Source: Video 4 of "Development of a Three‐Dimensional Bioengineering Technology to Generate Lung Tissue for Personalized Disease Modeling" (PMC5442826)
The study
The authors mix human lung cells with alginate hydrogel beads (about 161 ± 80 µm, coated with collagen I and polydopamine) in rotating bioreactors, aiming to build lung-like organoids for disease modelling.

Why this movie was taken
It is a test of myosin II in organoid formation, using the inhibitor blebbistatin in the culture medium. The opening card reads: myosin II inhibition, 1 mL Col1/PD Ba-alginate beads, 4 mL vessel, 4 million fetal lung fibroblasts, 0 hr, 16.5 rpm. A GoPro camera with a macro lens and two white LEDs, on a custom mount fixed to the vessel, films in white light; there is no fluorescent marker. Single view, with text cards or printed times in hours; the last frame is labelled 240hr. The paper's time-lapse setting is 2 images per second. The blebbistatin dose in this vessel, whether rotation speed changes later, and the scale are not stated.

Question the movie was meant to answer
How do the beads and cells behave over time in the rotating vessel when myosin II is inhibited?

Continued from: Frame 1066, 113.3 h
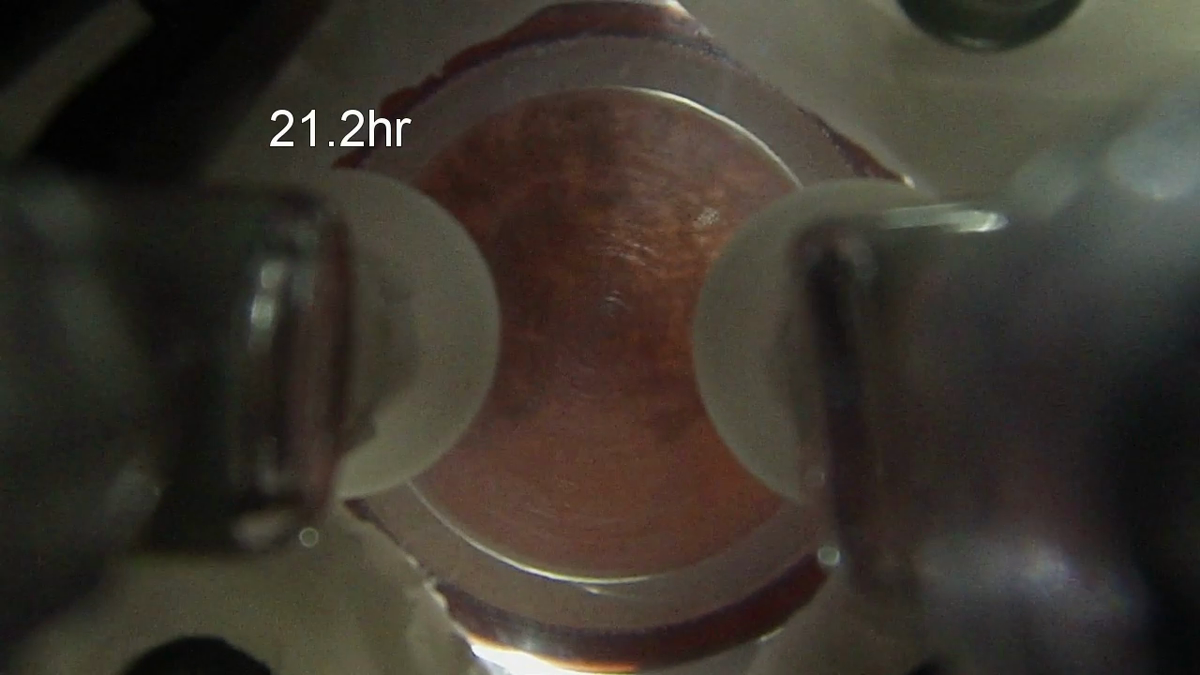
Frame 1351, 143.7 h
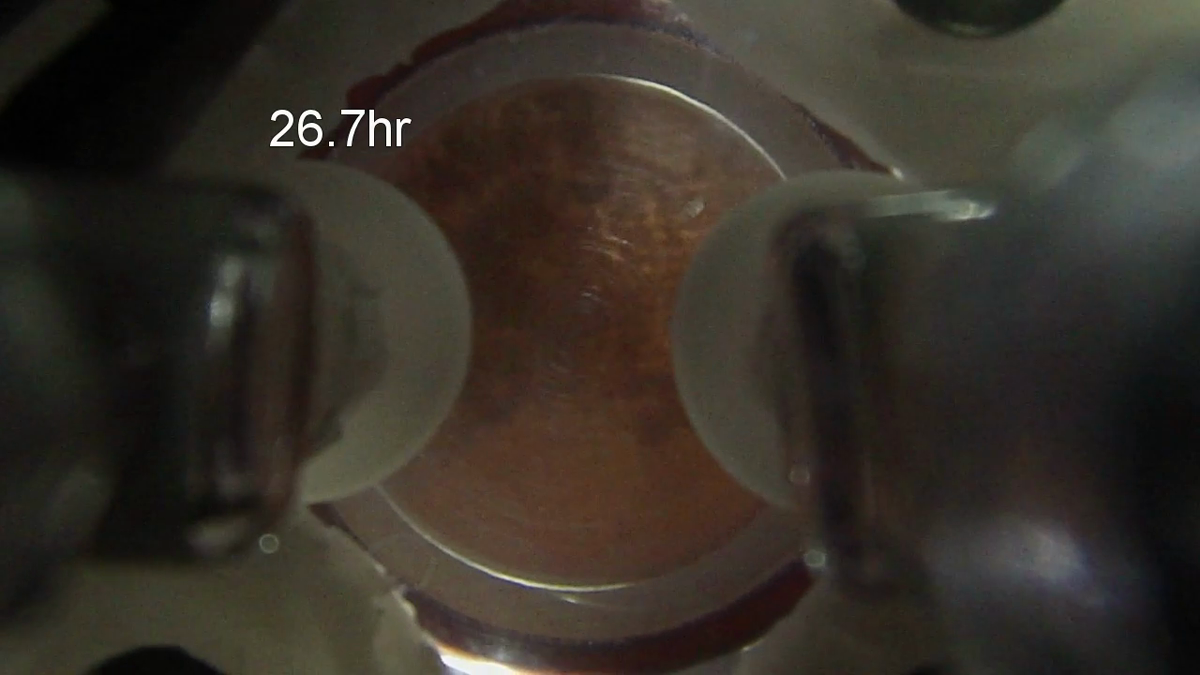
The fibroblasts keep the beads locked in one arrangement but do not visibly tighten them. Between 21.2 and 26.7 hr on the printed clock, the same dark, soft-edged clusters stay packed in the upper and middle vessel above clear medium. Their pattern repeats at 22.5 and 26.7 hr, and within each recording it survives the changing direction of gravity. The view dims slightly at 26.7 hr, which makes the clusters look fainter without any loss of material.

More than five hours is ample for fibroblasts to spread and strengthen integrin contacts with collagen, and in many cultures long enough for contraction to begin showing. The stalled state therefore fits adhesion that holds beads in place without enough myosin II pull to draw them in. Anchorage to the vessel face could also resist shrinkage, and too few bridges would look the same.

The medium moves further in the acid direction with each later recording while the fittings do not. Lactate and CO2 from living fibroblasts are the likeliest source, so the lack of compaction probably does not mean the cells have died in the drug.

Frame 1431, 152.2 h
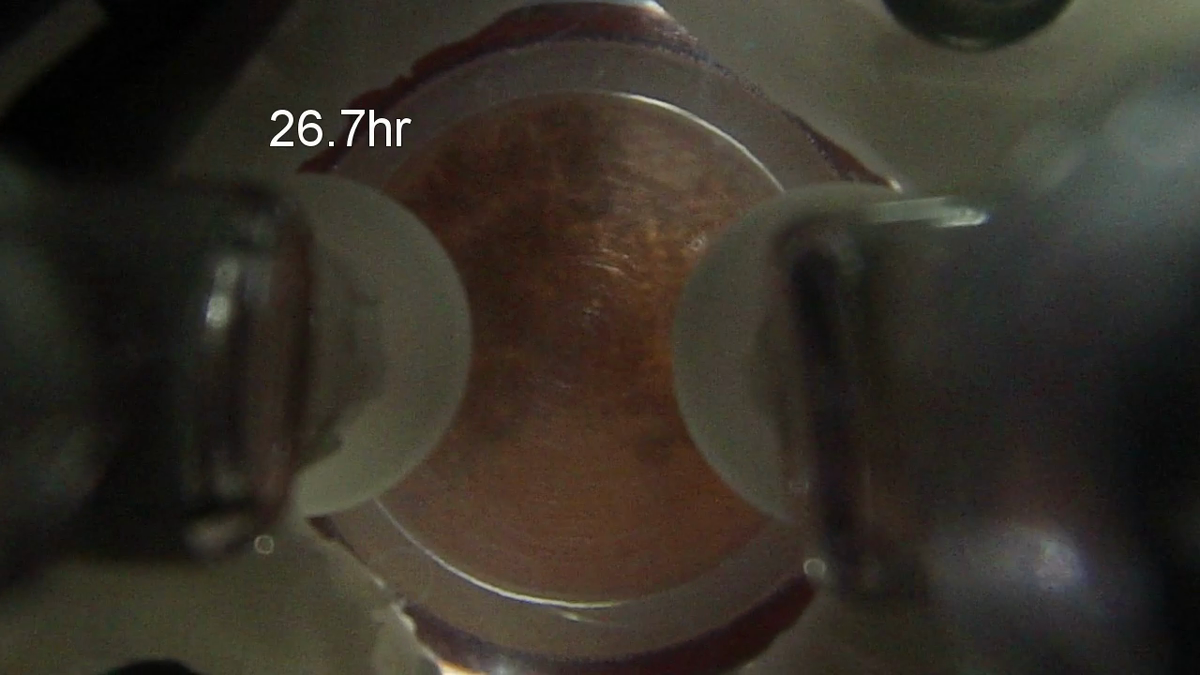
The fibroblast–bead body holds its arrangement, with no sign of tightening while the printed clock stays at 26.7 hr. Dark, soft-edged clusters persist in the upper and middle vessel, including one low on one side, above the same clear zone. The vessel goes through about two more turns, and the clusters move only where the rim moves with them.

Material that keeps station with the rim throughout a turn is restrained, not freely settling. Integrin–collagen bridges between beads, anchorage to the vessel face by cells or polydopamine, or both could do this. A body that never tumbles cannot separate these, because beads stuck singly to the face would also stay put. This recording is too short to judge slow contraction, so it adds no evidence about residual myosin II pull.

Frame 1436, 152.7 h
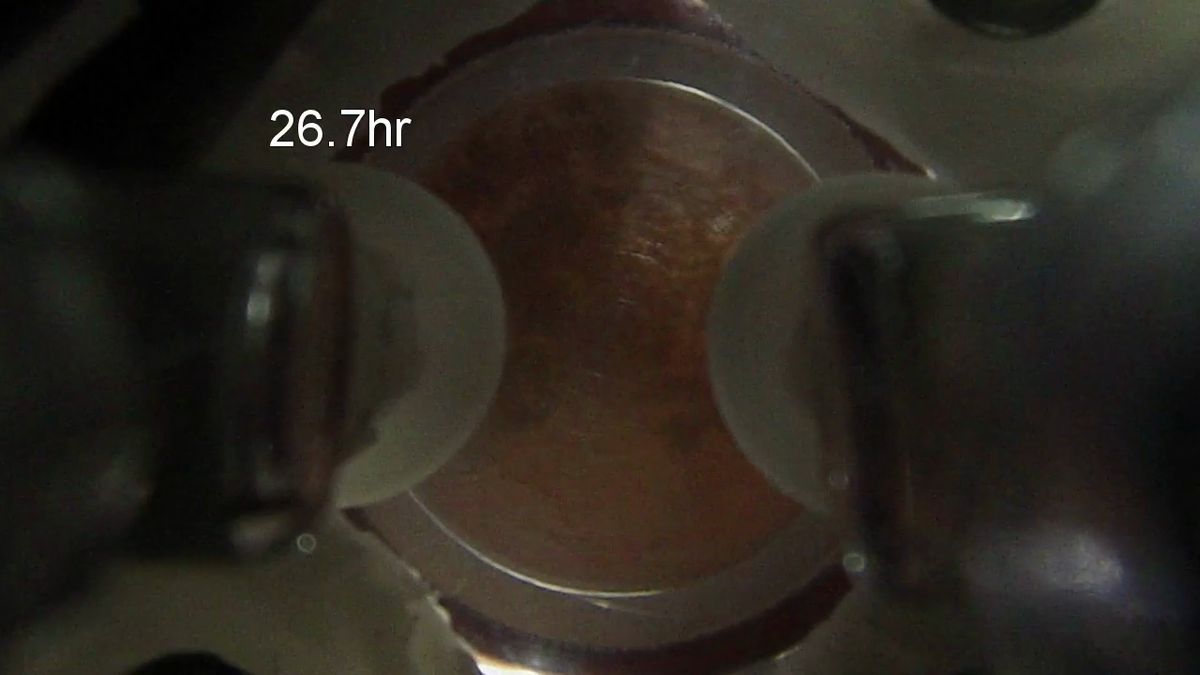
The fibroblast–bead body shows no visible change, although the view jumps in position and brightness in a single step. That jump looks like a cut to another recording rather than movement of the culture, so more time may have passed than the printed 26.7 hr suggests. The dark, soft-edged clusters keep their spacing from the rim and from one another across it. They belong to the vessel or its contents and are not marks on the lens.

No cluster visibly merges, tightens or sharpens its edge. Integrin–collagen bridges may be holding beads together with little myosin II pull, but beads stuck to the vessel face would look the same. If time was skipped here, the unchanged pattern fits an anchored, uncontracted state, yet its length is unknown, so the test of myosin II rests on comparison with later culture times.

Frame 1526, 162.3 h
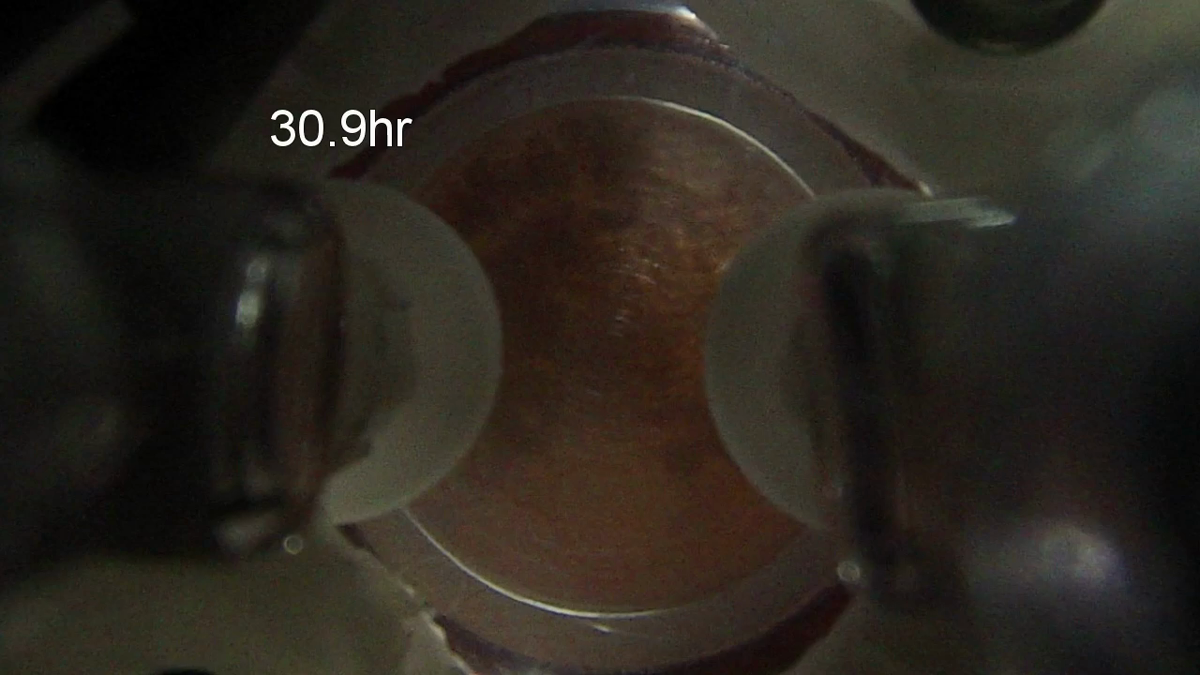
The fibroblast–bead body keeps its pattern after another four hours, now 30.9 hr on the printed clock, and has not visibly tightened. The same soft-edged dark clusters lie packed in the upper and middle vessel, above the clear zone.

Outside light catches the upper and lower rim in turn, probably because the mounted camera passes through different phases of rotation. The clusters keep their places relative to the rim through about two turns. Freely settling beads should shift as gravity's direction turns, as they did at 20 hr. These are therefore probably held to one another or to the vessel face by fibroblasts on collagen, or by the sticky polydopamine coat.

Holding position needs adhesion but little myosin II pull, so nearly ten hours without visible change fits blocked contraction without proving it. The medium has shifted further in the acid direction while the fittings have not, as expected if the fibroblasts are still metabolising.

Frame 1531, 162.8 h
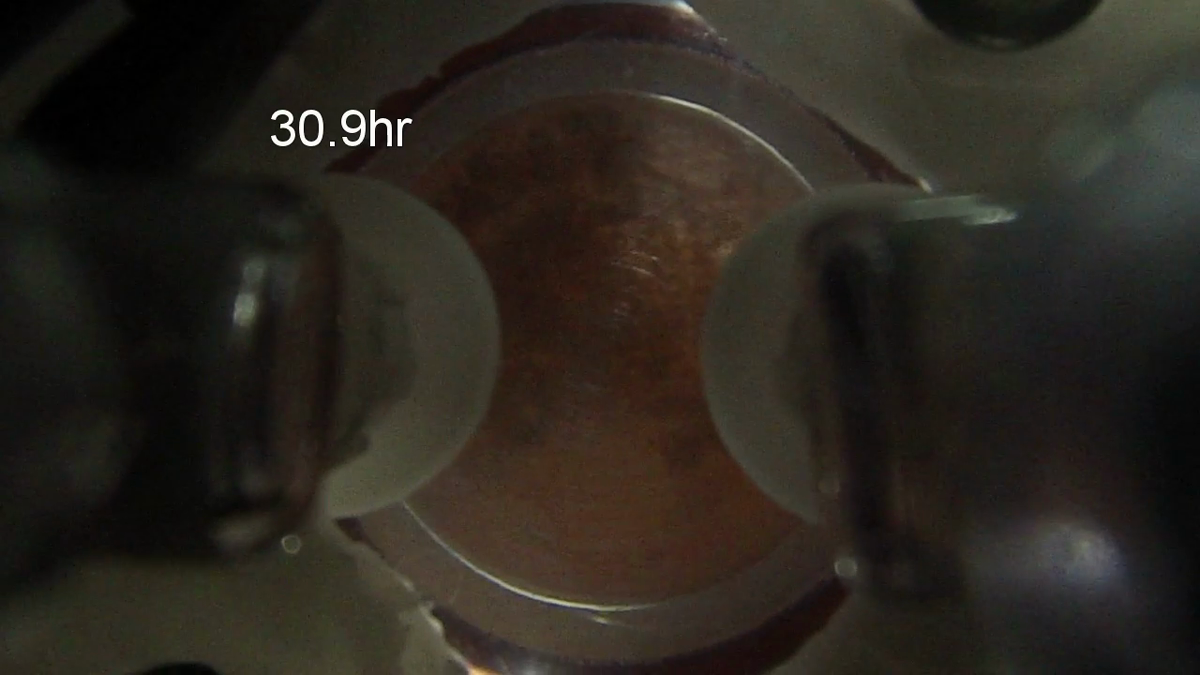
The fibroblast–bead groups show no visible change while the printed clock stays at 30.9 hr. The dark, soft-edged patches keep their places in the upper and middle vessel above the smoother zone. They look slightly crisper, but the whole view shifts and its tint changes too, so this is not evidence of tightening.

Beads that hold station this well are probably restrained by one another or by the vessel face, through fibroblasts gripping collagen or through the polydopamine coat. Neither needs myosin II pull. A short interval cannot show slow contraction, so the absence of compaction here adds nothing about how completely blebbistatin blocks it. Later culture times must show whether the groups ever draw together.

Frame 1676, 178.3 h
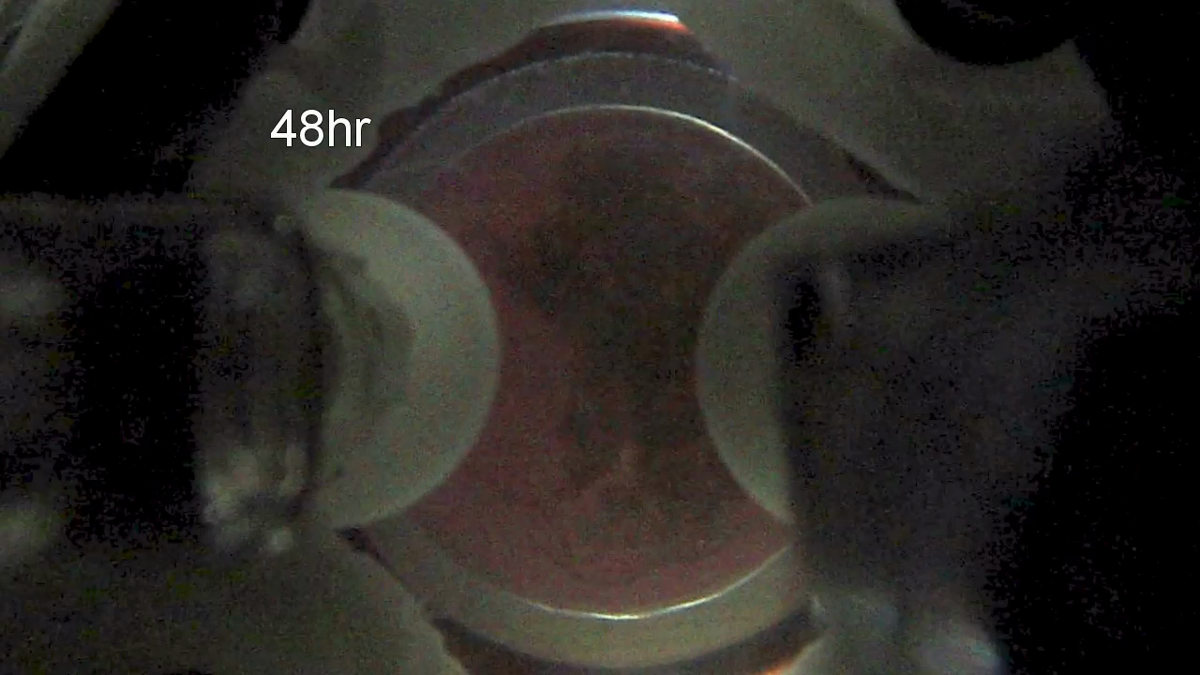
The fibroblasts appear to have joined the beads into one broad, ragged mass by 48 hr on the printed clock, the clearest sign of aggregation so far. Where a mottled body of packed clusters lay at 30.9 hr, a nearly continuous dark mass now runs from the upper vessel through the middle, filling about half of the visible window, with uneven extensions below and clear medium on one side. It keeps its shape and place through more than three turns of the vessel, so it is restrained rather than simply settled. The new arrangement arose during the unfilmed 17 hours.

That gap allows fibroblasts to spread between collagen coats, add integrin contacts and lay down matrix, so groups could merge. This needs little myosin II pull, and the ragged outline fits linking without strong compaction. Some myosin activity may nevertheless remain, since blebbistatin is degraded by blue light (PMC4886532) and its dose here is unknown.

The medium has swung back in the alkaline direction far more than the fittings changed hue, so it was probably exchanged. That handling could itself have dislodged the clusters and pushed them together. The mass is not seen tumbling, so beads stuck to the vessel face cannot be excluded.

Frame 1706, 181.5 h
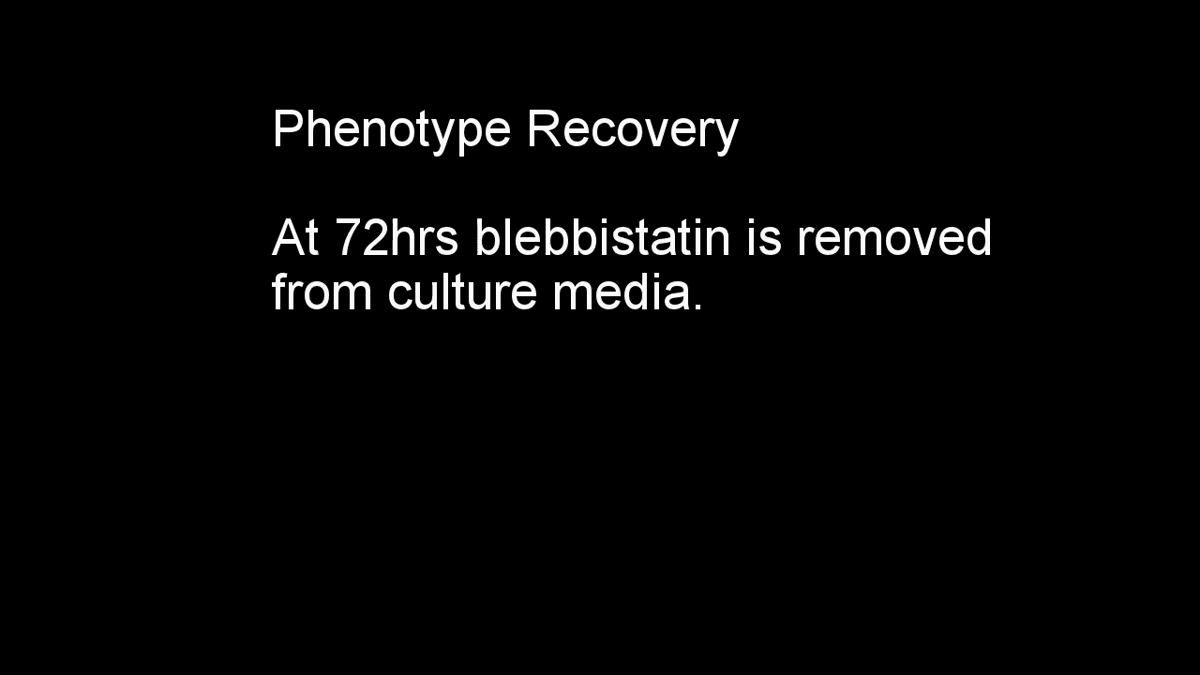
The fibroblasts are now released from myosin II inhibition: the card, titled "Phenotype Recovery", says blebbistatin is removed from the medium at 72 hr. It shows no cells or beads, so any change in the ragged mass since 48 hr is unknown. The title implies that the authors judged organoid formation to be impaired until then.

Blebbistatin binds myosin II reversibly. In other cells, washout restores contractility within minutes to hours, as myosin resumes pulling on actin, stress fibres re-form and focal adhesions mature. Fibroblasts already bridging collagen coats could then pull without first having to find beads, although drug retained in the alginate might delay this.

If missing tension was the block, the mass should shrink, gain a sharper edge and clear the medium around it. Such a recovery would also argue against dead cells or failed attachment. Fresh medium, handling and longer culture could contribute, and no vessel kept in blebbistatin is shown for comparison.

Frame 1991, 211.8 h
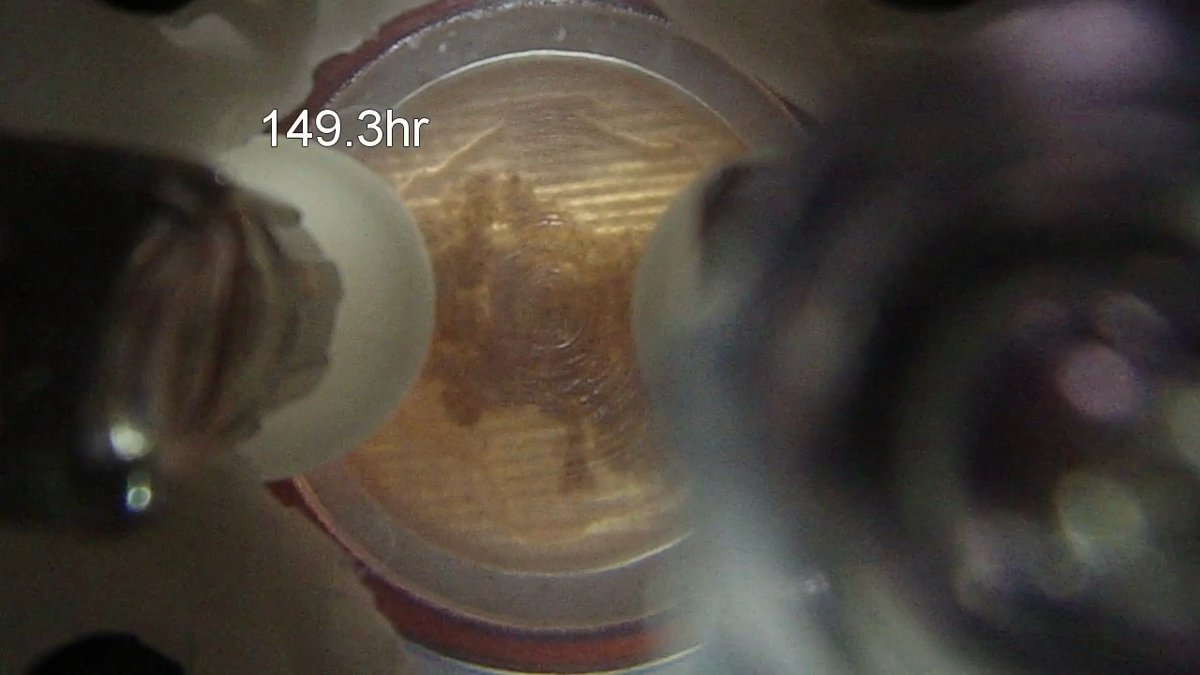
The fibroblasts and beads now form a more distinct, lobed body lying across the middle of the vessel, with clear medium above and below it. This is compatible with restored contraction: 72 h after washout, myosin II could again pull on actin and draw bridged beads together. The body is not clearly smaller, however. It covers roughly half of the visible window, much as the mass did at 48 hr, and an LED hides one side. Its sharper outline also owes something to brighter lighting. The change happened unfilmed between 48 and 144 hr, so it cannot be dated to drug removal; longer culture, more cells or new matrix could also contribute.

From 144 to 149.3 hr the body keeps the same lobes and lower projection through several turns of the vessel. It is therefore held against gravity, either anchored to the vessel face or wedged across it, probably as one linked tissue. Anchorage would resist further shrinkage even with myosin II active.

Between these times the medium shifts in the direction phenol red takes on acidification, more than the surrounding hardware does. Lactate and CO2 from living fibroblasts are the likeliest cause, as before 30.9 hr, although re-equilibration of CO2 or camera processing could contribute.

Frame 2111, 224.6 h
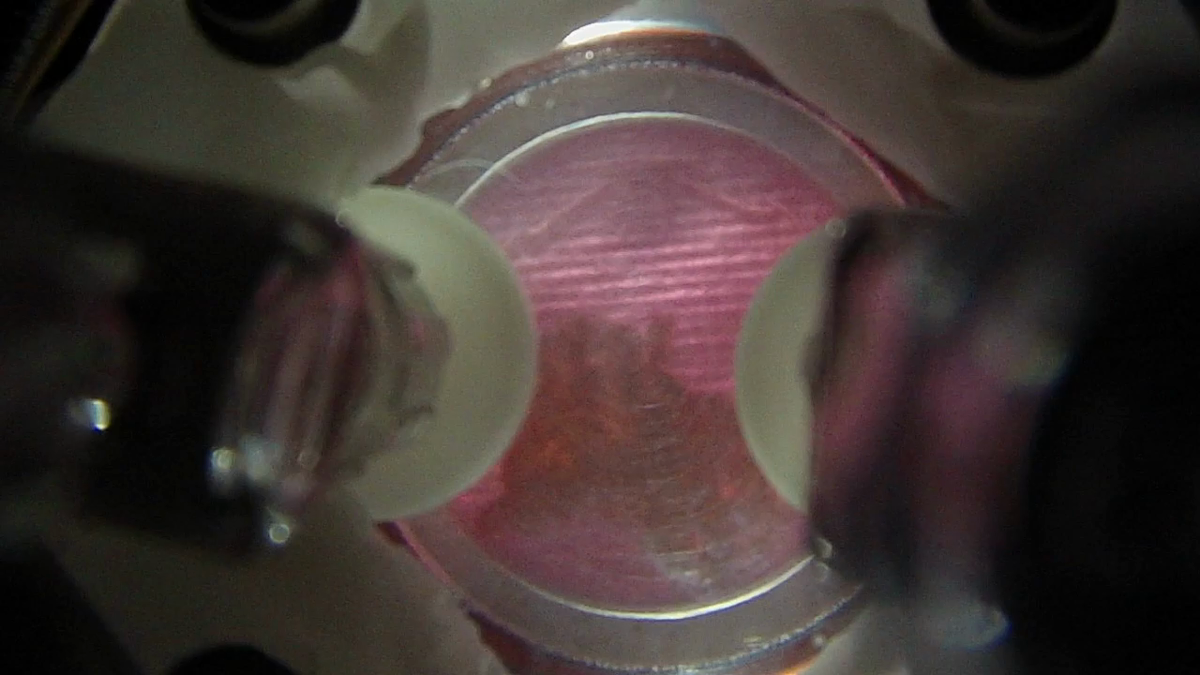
The fibroblast–bead mass stays held in place from 149.3 to 152 hr, keeping its lobed outline while the vessel turns, then appears lower in the vessel in a new recording whose opening carries no printed clock. It has left the upper half clear and lies as a broad body toward the lower rim, with a ragged upper edge. The jump between recordings is too abrupt for cell contraction, and the camera and lights have also been reset, so the mass moved during unfilmed time. If it was anchored to the vessel face, it has come loose, either because handling detached it or because renewed tension pulled it free. It could have travelled as one bridged tissue, but its changed outline and the LEDs hiding its sides leave regrouping possible, and tightening cannot be judged.

The medium shifts in the direction phenol red takes as pH rises, more than the hardware changes, so a medium exchange is likely. This supports the earlier reading that living fibroblasts had acidified the culture through lactate and CO2. Fresh medium would replenish nutrients for renewed myosin II pull, though none is visible yet.

